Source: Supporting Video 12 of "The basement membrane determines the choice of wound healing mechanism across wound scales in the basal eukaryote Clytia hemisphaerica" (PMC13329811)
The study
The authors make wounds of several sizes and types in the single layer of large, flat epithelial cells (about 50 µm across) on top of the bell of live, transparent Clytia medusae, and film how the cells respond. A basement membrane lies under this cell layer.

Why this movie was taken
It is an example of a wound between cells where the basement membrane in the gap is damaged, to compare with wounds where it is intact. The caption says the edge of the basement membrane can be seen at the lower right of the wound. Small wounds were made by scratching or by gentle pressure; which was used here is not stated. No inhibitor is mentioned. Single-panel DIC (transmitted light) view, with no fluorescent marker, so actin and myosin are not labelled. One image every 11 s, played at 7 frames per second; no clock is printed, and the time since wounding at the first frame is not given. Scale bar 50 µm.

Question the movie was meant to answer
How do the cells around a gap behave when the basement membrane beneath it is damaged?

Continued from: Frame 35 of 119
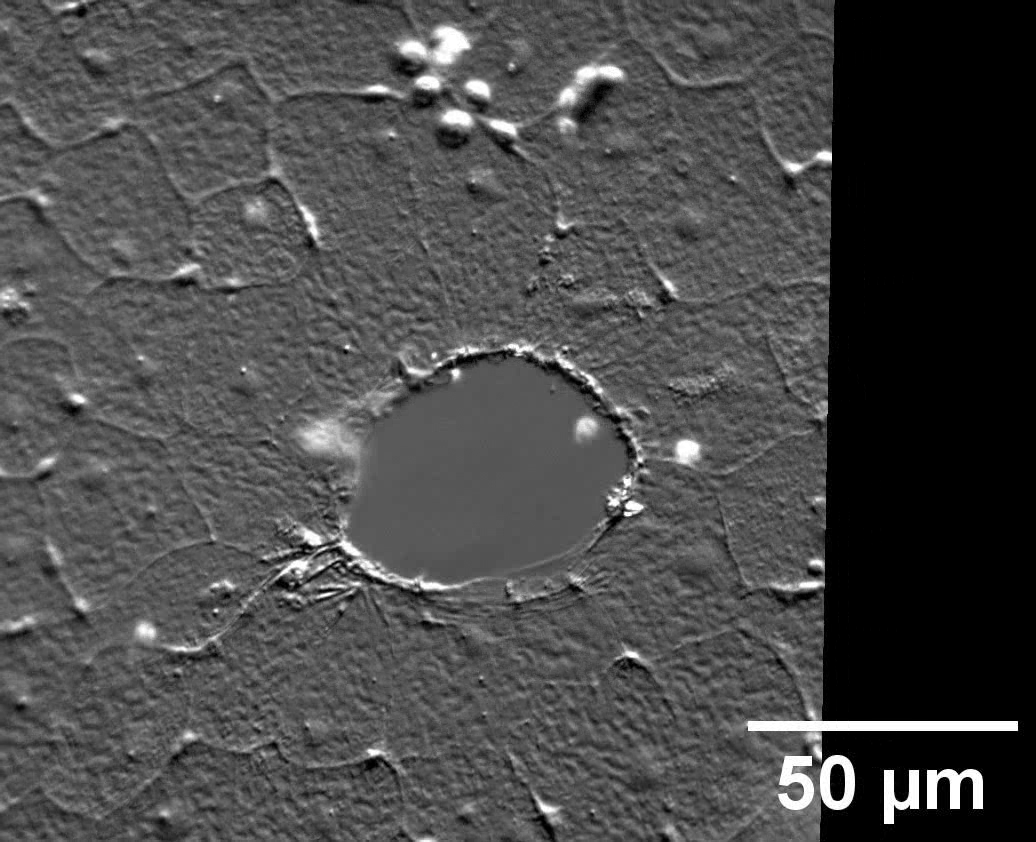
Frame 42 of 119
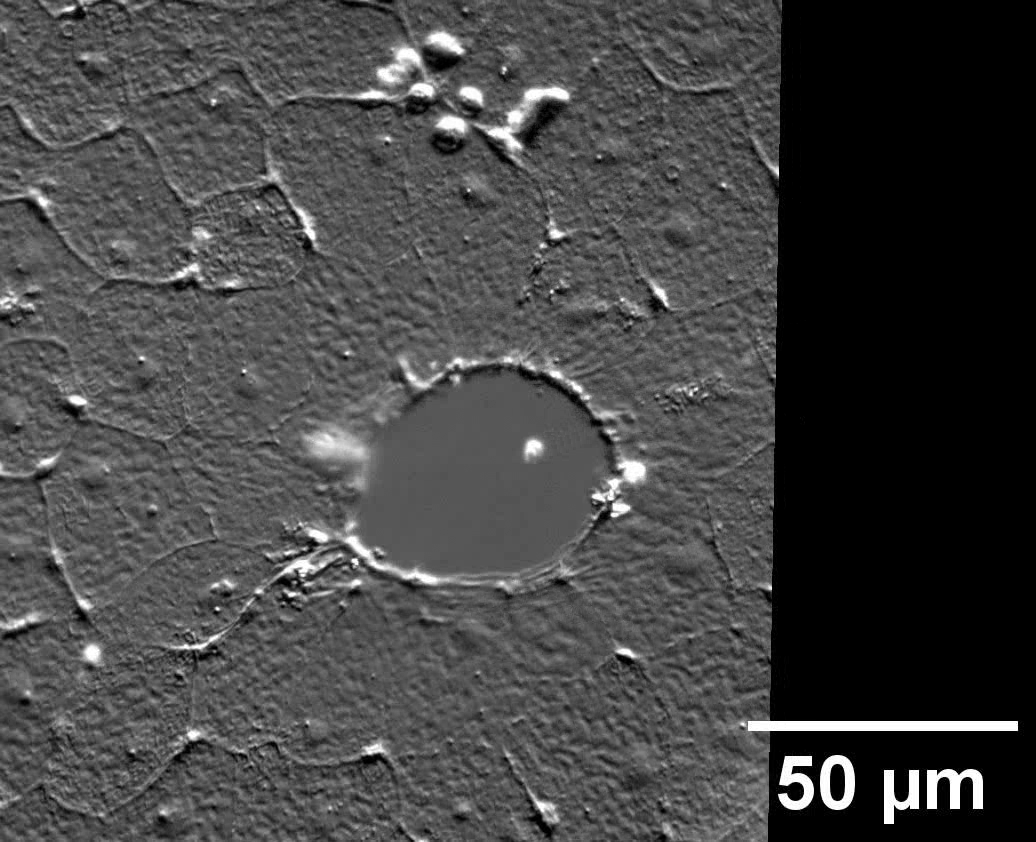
The marginal cells keep drawing the gap closed as a ring: in 77 s it shrinks from about 54 by 43 µm to 46 by 38 µm, losing roughly a quarter of its area at close to the earlier pace. The upper and right margins advance most, by about 2–4 µm, and the sheet comes with them. Junctions beyond the upper margin and the granular cluster behind the right margin move inward by about 1.5–2 µm, while junctions farther to the left barely shift. Ripples still fan out from the upper-right rim, as expected if a shortening edge, probably an actomyosin cable, gathers the cells behind it.

At the lower right, the beaded cell margin has nearly caught up with the probable basement membrane edge: the strip between them falls from about 3–5 µm to 2 µm or less, and the edge becomes one of several parallel lines along the rim. Cells may be sliding over the membrane there, or folding it as they are pulled; no broad lamellipodium is visible, though a thin one could be missed.

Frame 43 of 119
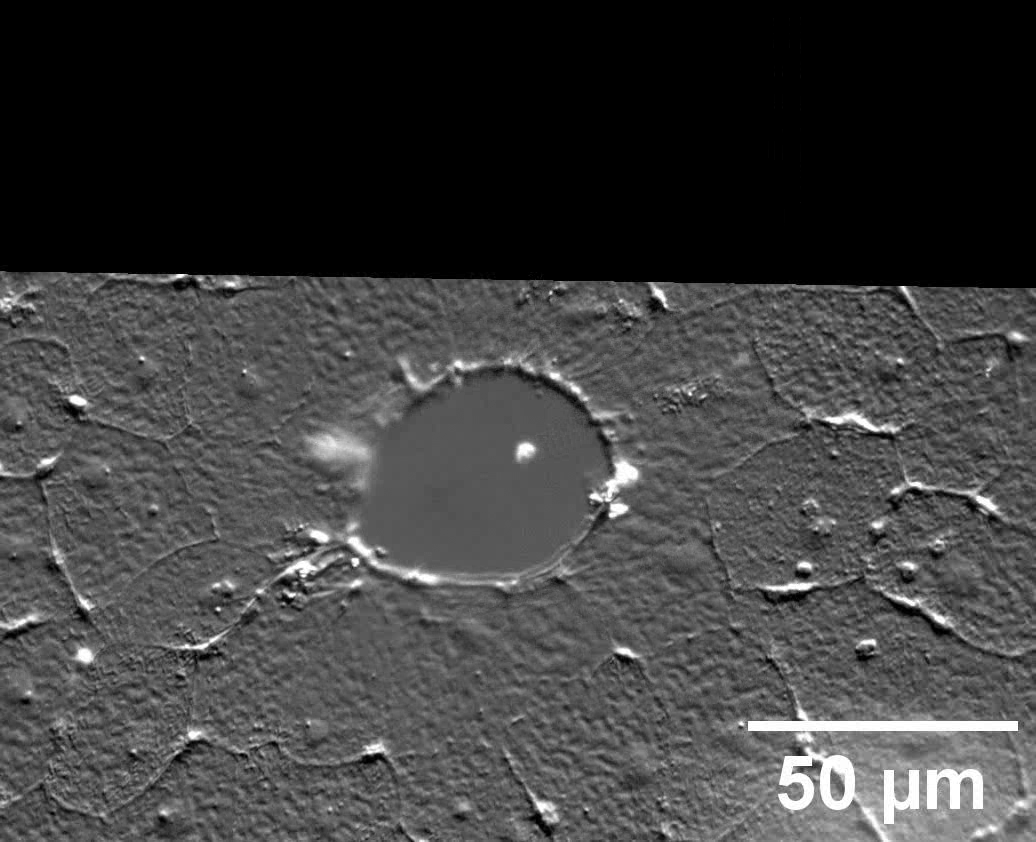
The marginal cells show no measurable advance in these 11 s: the gap stays near 46 by 39 µm, as expected when closure takes several frames to show. The large shift in view is the stage being moved, not a contraction of the bell, because the cell junctions around the gap keep their shape and spacing.

The new field reveals the sheet farther to the right, where cells roughly 30–80 µm from the gap remain joined along raised boundaries. Damage therefore looks local, leaving intact neighbours that can resist or follow the marginal pull, though one view cannot tell which.

The bright specks, including the round body beside the right margin, stay with the sample through the stage move but slide together about 1.5 µm past the tissue. They are probably debris on the coverslip or in the water, so that round body does not mark the margin's movement. The irregular clump on the rim does stay with the edge. At the lower right, the narrow strip beside the probable basement membrane edge is unchanged.

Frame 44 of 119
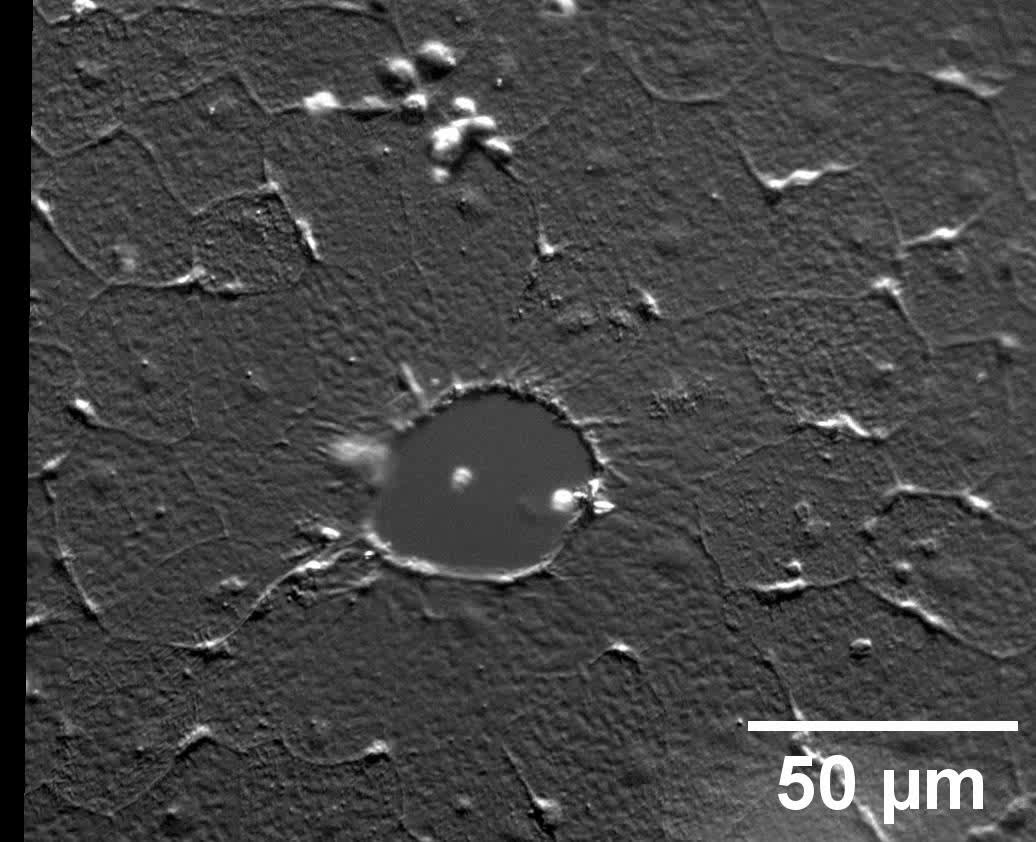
The marginal cells have drawn the gap in markedly, from about 46 by 39 µm to 40 by 35 µm, losing roughly a fifth of its area. At the earlier pace this would take nearly a minute, so recording probably paused while the view was reset; the jump need not mean a sudden contraction.

The sheet follows on most sides. The left, right and upper margins advance about 2.5–3.5 µm and the lower one less, while junctions on the right shift in by about 2 µm and those on the left by about 1 µm. Short creases radiate more plainly from the upper and side margins. They fit a shortening rim, probably an actomyosin cable, gathering the cells behind it, though sharper focus helps show them.

No broad lamellipodia appear. At the lower right, the probable basement membrane line no longer separates clearly from the cell margin, so cells may have reached it, or focus may hide it. The newly visible cells above remain joined.

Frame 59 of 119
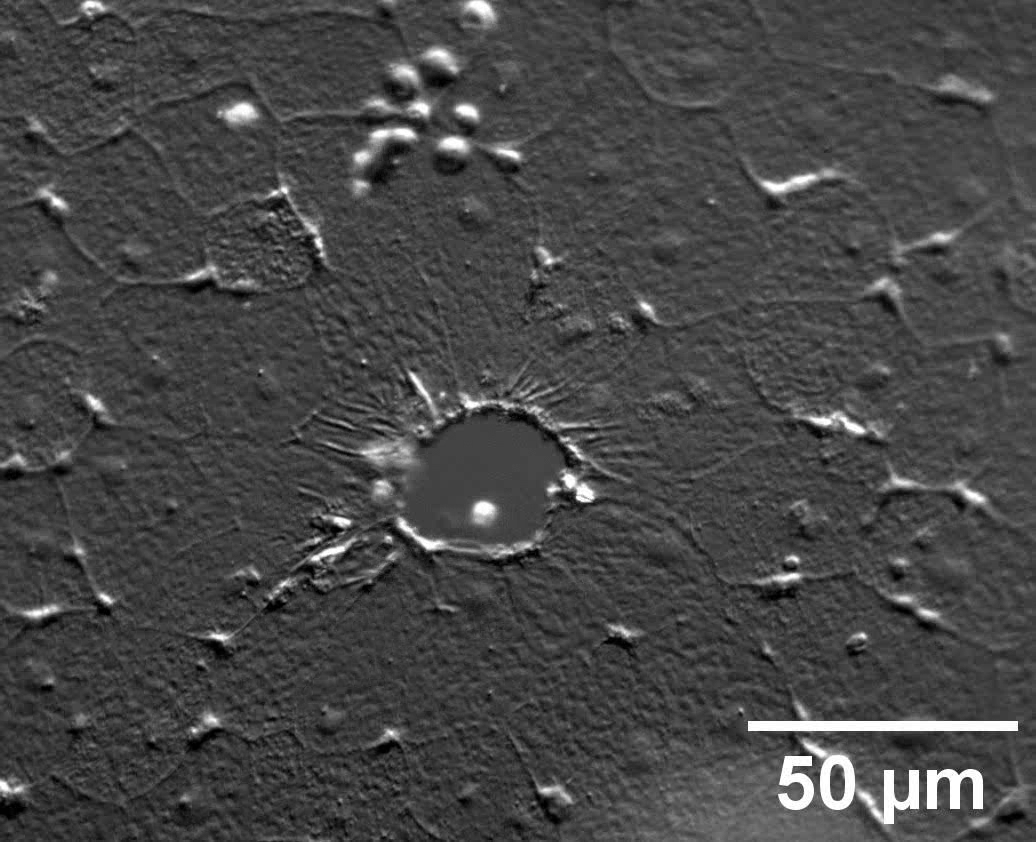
The marginal cells keep shortening the rim and folding the sheet behind it. In about 165 s the gap shrinks steadily from roughly 40 by 35 µm to 31 by 26 µm, losing about two-fifths of its area, and the rim becomes about a quarter shorter. Radial creases deepen and multiply, reaching 10–20 µm back on the left and upper sides, as expected when a contracting rim, probably an actomyosin cable, squeezes tissue around it while pulling it inward. Underlying basement membrane may be folding too; DIC cannot separate the layers.

The pull still moves the neighbours: a junction below the gap rises about 3–4 µm, close to the lower margin's advance, and left and right junctions follow by about 2–3 µm. Closure began faster but has since held a fairly steady pace, making passive relaxation alone less likely. The edge stays beaded, without broad lamellipodia. No separate basement membrane line is visible at the lower right.

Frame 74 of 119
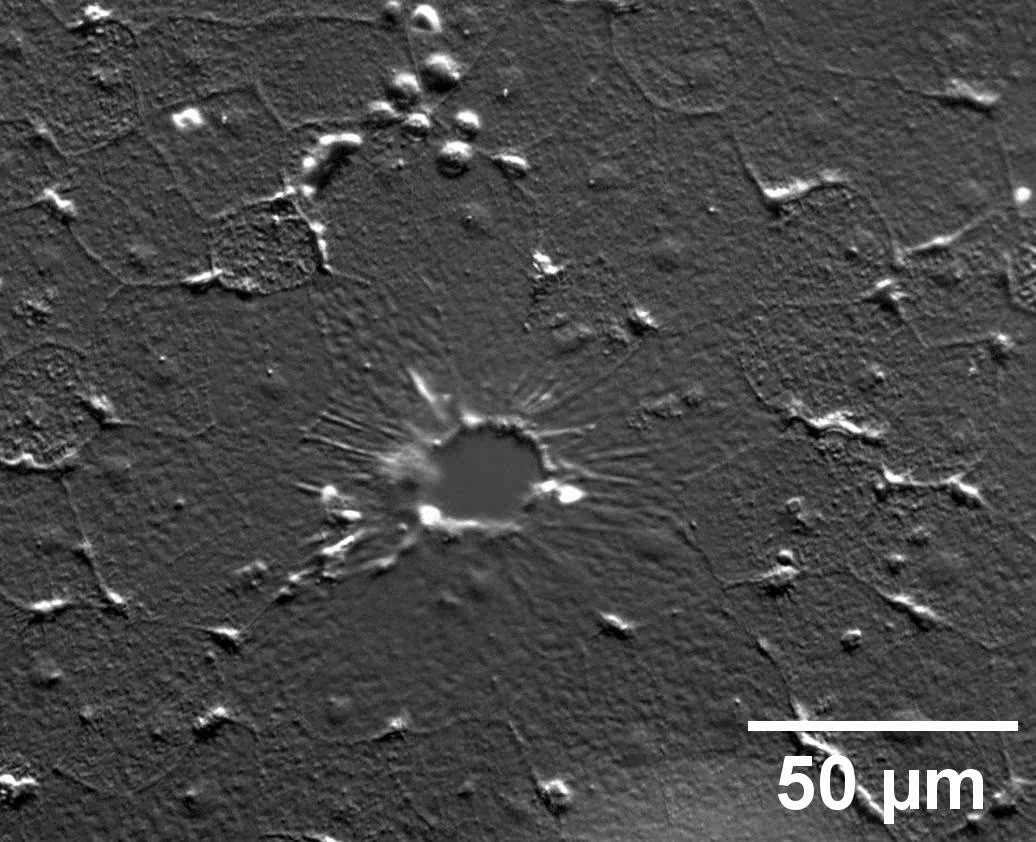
The marginal cells keep tightening the rim, and the smaller ring has not stalled. Over about 165 s the gap shrinks from roughly 31 by 26 µm to 21 by 18 µm, losing about half its area, with its width falling at about the earlier pace. The left, right and lower margins each advance about 4–5 µm and the upper one less.

Neighbouring junctions now follow only partly, by about 1–2 µm, so the tissue between them and the rim must be stretching toward the gap while its circumference is squeezed. Creases fit that strain: they reach about 20 µm back on the left and right, like the gathers of a drawn purse string, probably pulled by actomyosin. The rim blurs while distant cells stay sharp, so it probably lies at a different depth, and a thin lamellipodium could be missed. No broad one appears. The bright body now at the lower-left margin is drifting debris, not an extruded cell.

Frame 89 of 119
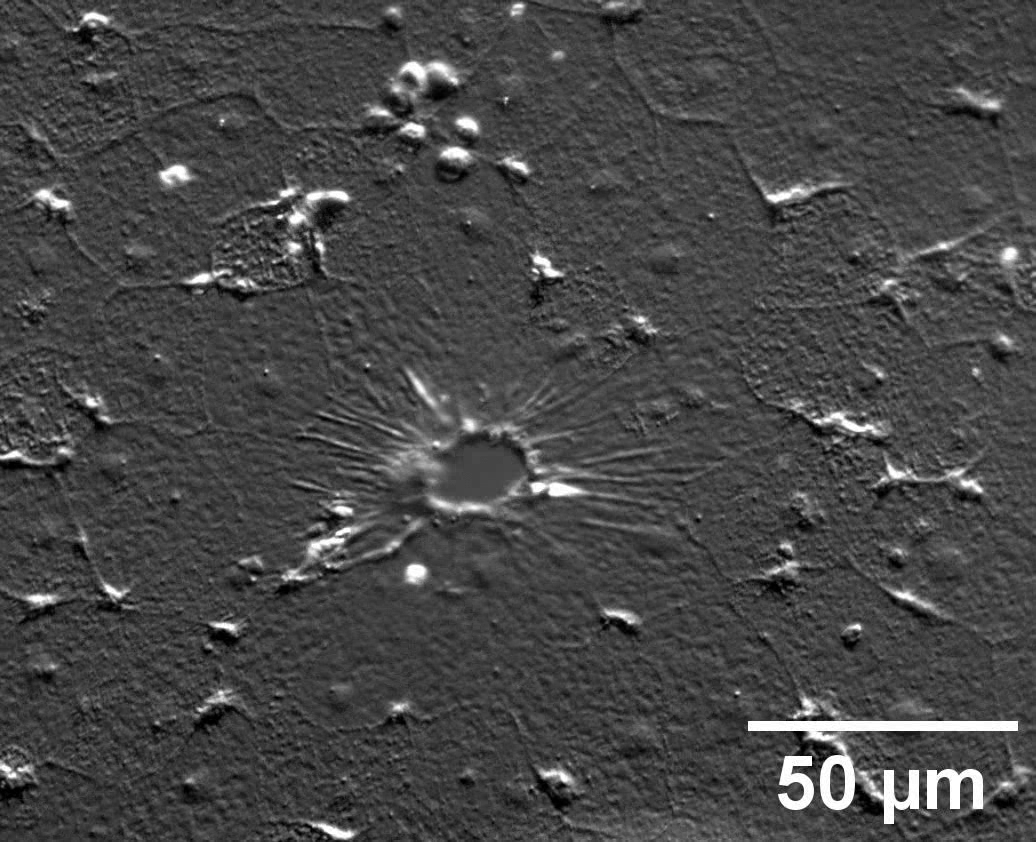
The marginal cells are still tightening the rim, but closure has slowed. Over about 165 s the gap shrinks from roughly 21 by 18 µm to 18 by 13 µm. It loses about 4 µm of mean diameter, against about 9 µm in the previous interval. The lower margin advances most, by about 3–4 µm, and the left one little, so the opening becomes oval.

The shortened rim must now squeeze more bunched tissue, which probably resists a contracting actomyosin cable. Creases reach about 25 µm back on the left and right, although sharper focus also reveals more of them. Weaker contraction, or sides still gripping basement membrane, could also explain the slowing. The neighbours now follow unequally: cells below the gap rise about 2 µm and those above come in by less than 1 µm, while the left and right flanks no longer draw closer together. Tissue on those flanks must therefore stretch toward the rim, where the creases are longest. No broad lamellipodium appears.

The body formerly at the lower-left margin has slid away from the wound with other floating particles, confirming it as debris. The apparent change beside the granular cell above is the same sliding, not cell contraction.

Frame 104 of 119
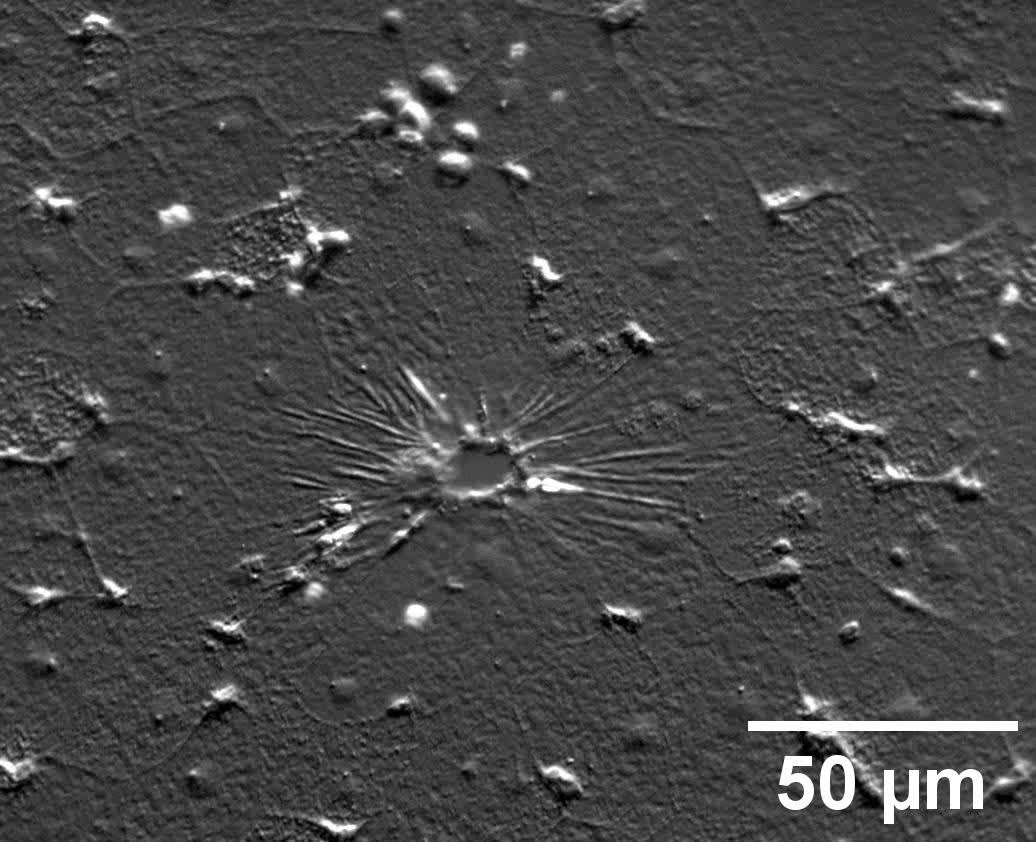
The marginal cells are still tightening the rim at the slower pace, without stalling. Over about 165 s the gap shrinks from roughly 18 by 13 µm to 13 by 9 µm, losing about half its area. Mean diameter falls by about 4–5 µm, much as before, so bunched tissue has not yet stopped the pull. The left margin now advances about as much as the others, roughly 2–3 µm each, which weakens the idea that basement membrane was holding that side.

Nearby junctions above and below follow by only about 1 µm, so shortening and folding remain concentrated near the rim. Creases now reach about 30 µm or more back on the left and right, though sharper focus again reveals some of this length. A contracting actomyosin cable probably gathers the cells, perhaps with basement membrane folded beneath them. With the rim now in better focus, no broad lamellipodium crosses the smooth floor, although a very thin one could still escape DIC.

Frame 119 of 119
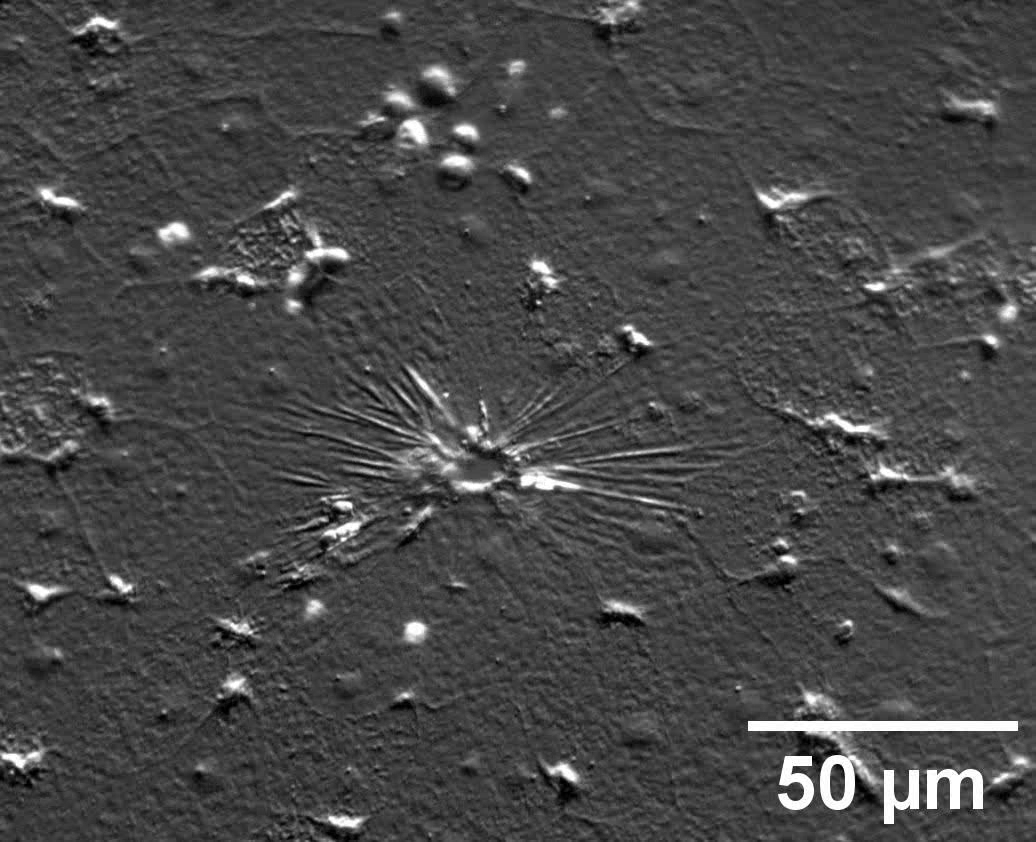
The marginal cells have nearly drawn the gap shut, and it is still open when the movie ends. Over about 165 s it shrinks from roughly 13 by 9 µm to 9 by 6 µm, losing about half its area, with mean diameter falling by some 3–4 µm, perhaps a little slower than before. The rim tightens gradually, without a final snap or a stall.

Junctions below the gap still rise by about 1 µm while those above barely move, so most of the strain stays near the rim. Gathered tissue now radiates as a rosette, with faint creases about 40 µm out on the right and new ripples above, partly revealed by focus. A shortening actomyosin cable would produce this, probably with basement membrane folded in too.

A brighter band lines the lower rim, probably its raised edge, though a thin lamellipodium cannot be excluded. Across the movie, cells around this damaged membrane close the gap mainly by gathering the sheet inward, without visible broad crawling.

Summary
Clytia's bell is covered by one layer of broad, flat epithelial cells, joined by junctions and resting on a basement membrane over mesoglea. Here the cells around an 85 by 70 µm gap pull inward as a connected ring. By 2.2 min the gap has lost about a quarter of its area, with edge and neighbouring junctions moving together. It measures about 66 by 55 µm at 3.7 min and 54 by 43 µm at 6.2 min. At the lower right, meanwhile, cells cross a strip of probable membrane, which narrows from about 12 µm near 1 min to 2 µm or less by 7.5 min, when they reach its torn edge. A jump between frames 43 and 44 suggests a recording pause, so later times are minimum values. By 10.6 min the gap is about 31 by 26 µm and radial creases surround it, as expected if a shortening rim gathers the tissue behind it. Mean diameter falls by about 5 µm per min at first, about 3 µm per min from frame 44, and about 1.5 µm per min after 13.4 min, probably because bunched tissue resists. A gap of about 9 by 6 µm remains at 21.6 min. A contractile actomyosin cable probably drives this, although relaxation of the stretched sheet may have contributed early.

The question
Cells around this damaged basement membrane draw the gap in by a purse-string-like contraction, gathering the sheet instead of visibly crawling. The movie answers this partly. Frames 1–35 show the margin and neighbours moving inward together without broad lamellipodia, and frames 59–119 show the rim shrinking while creases deepen into a rosette. This agrees with earlier Clytia work, where lamellipodia vanish at a membrane tear and a purse string closes the rest (PMC5735930). The mechanism remains inferred, because actin and myosin are unlabelled. Broad lamellipodia would probably have been seen, since they show clearly by DIC in the companion wound of Movie S9, but a small thin one could be missed, and the low, unbeaded cell front on the lower-right strip may be one. The basement membrane edge is only probable, faint in about frames 4–10 and clearer in 18–42. This movie has no intact-membrane wound, so it cannot show that damage caused this behaviour, and it ends before closure.

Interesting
First, the cells may both slide over the torn basement membrane and drag it. Between frames 21 and 35 its probable edge moves inward about 3 µm, while a nearby junction moves about 4 µm and a cell corner at the margin about 5 µm, so the cells gain on it. Once reached, the edge curves and travels with the rim, as if the membrane were bunched. I am moderately confident; labelled laminin or collagen IV, imaged with cell membranes, would test this.

Second, the creases become longest on the left and right and shorter above and below. From frame 74 to 89 the tissue above and below still converges by almost 3 µm, while the left and right flanks do not. Stiffness or existing tension in the bell may differ with direction, although initial gap shape and focus could contribute. Confidence is low to moderate; laser cuts in different orientations and repeated wounds would test it.

Third, cell corners and boundaries far from the gap look thicker and brighter by frame 43 and remain so at 119. Cells may be responding at a distance, or handling and focus may explain it. Confidence is low; z-stacks of unwounded controls and junction or calcium reporters would help.

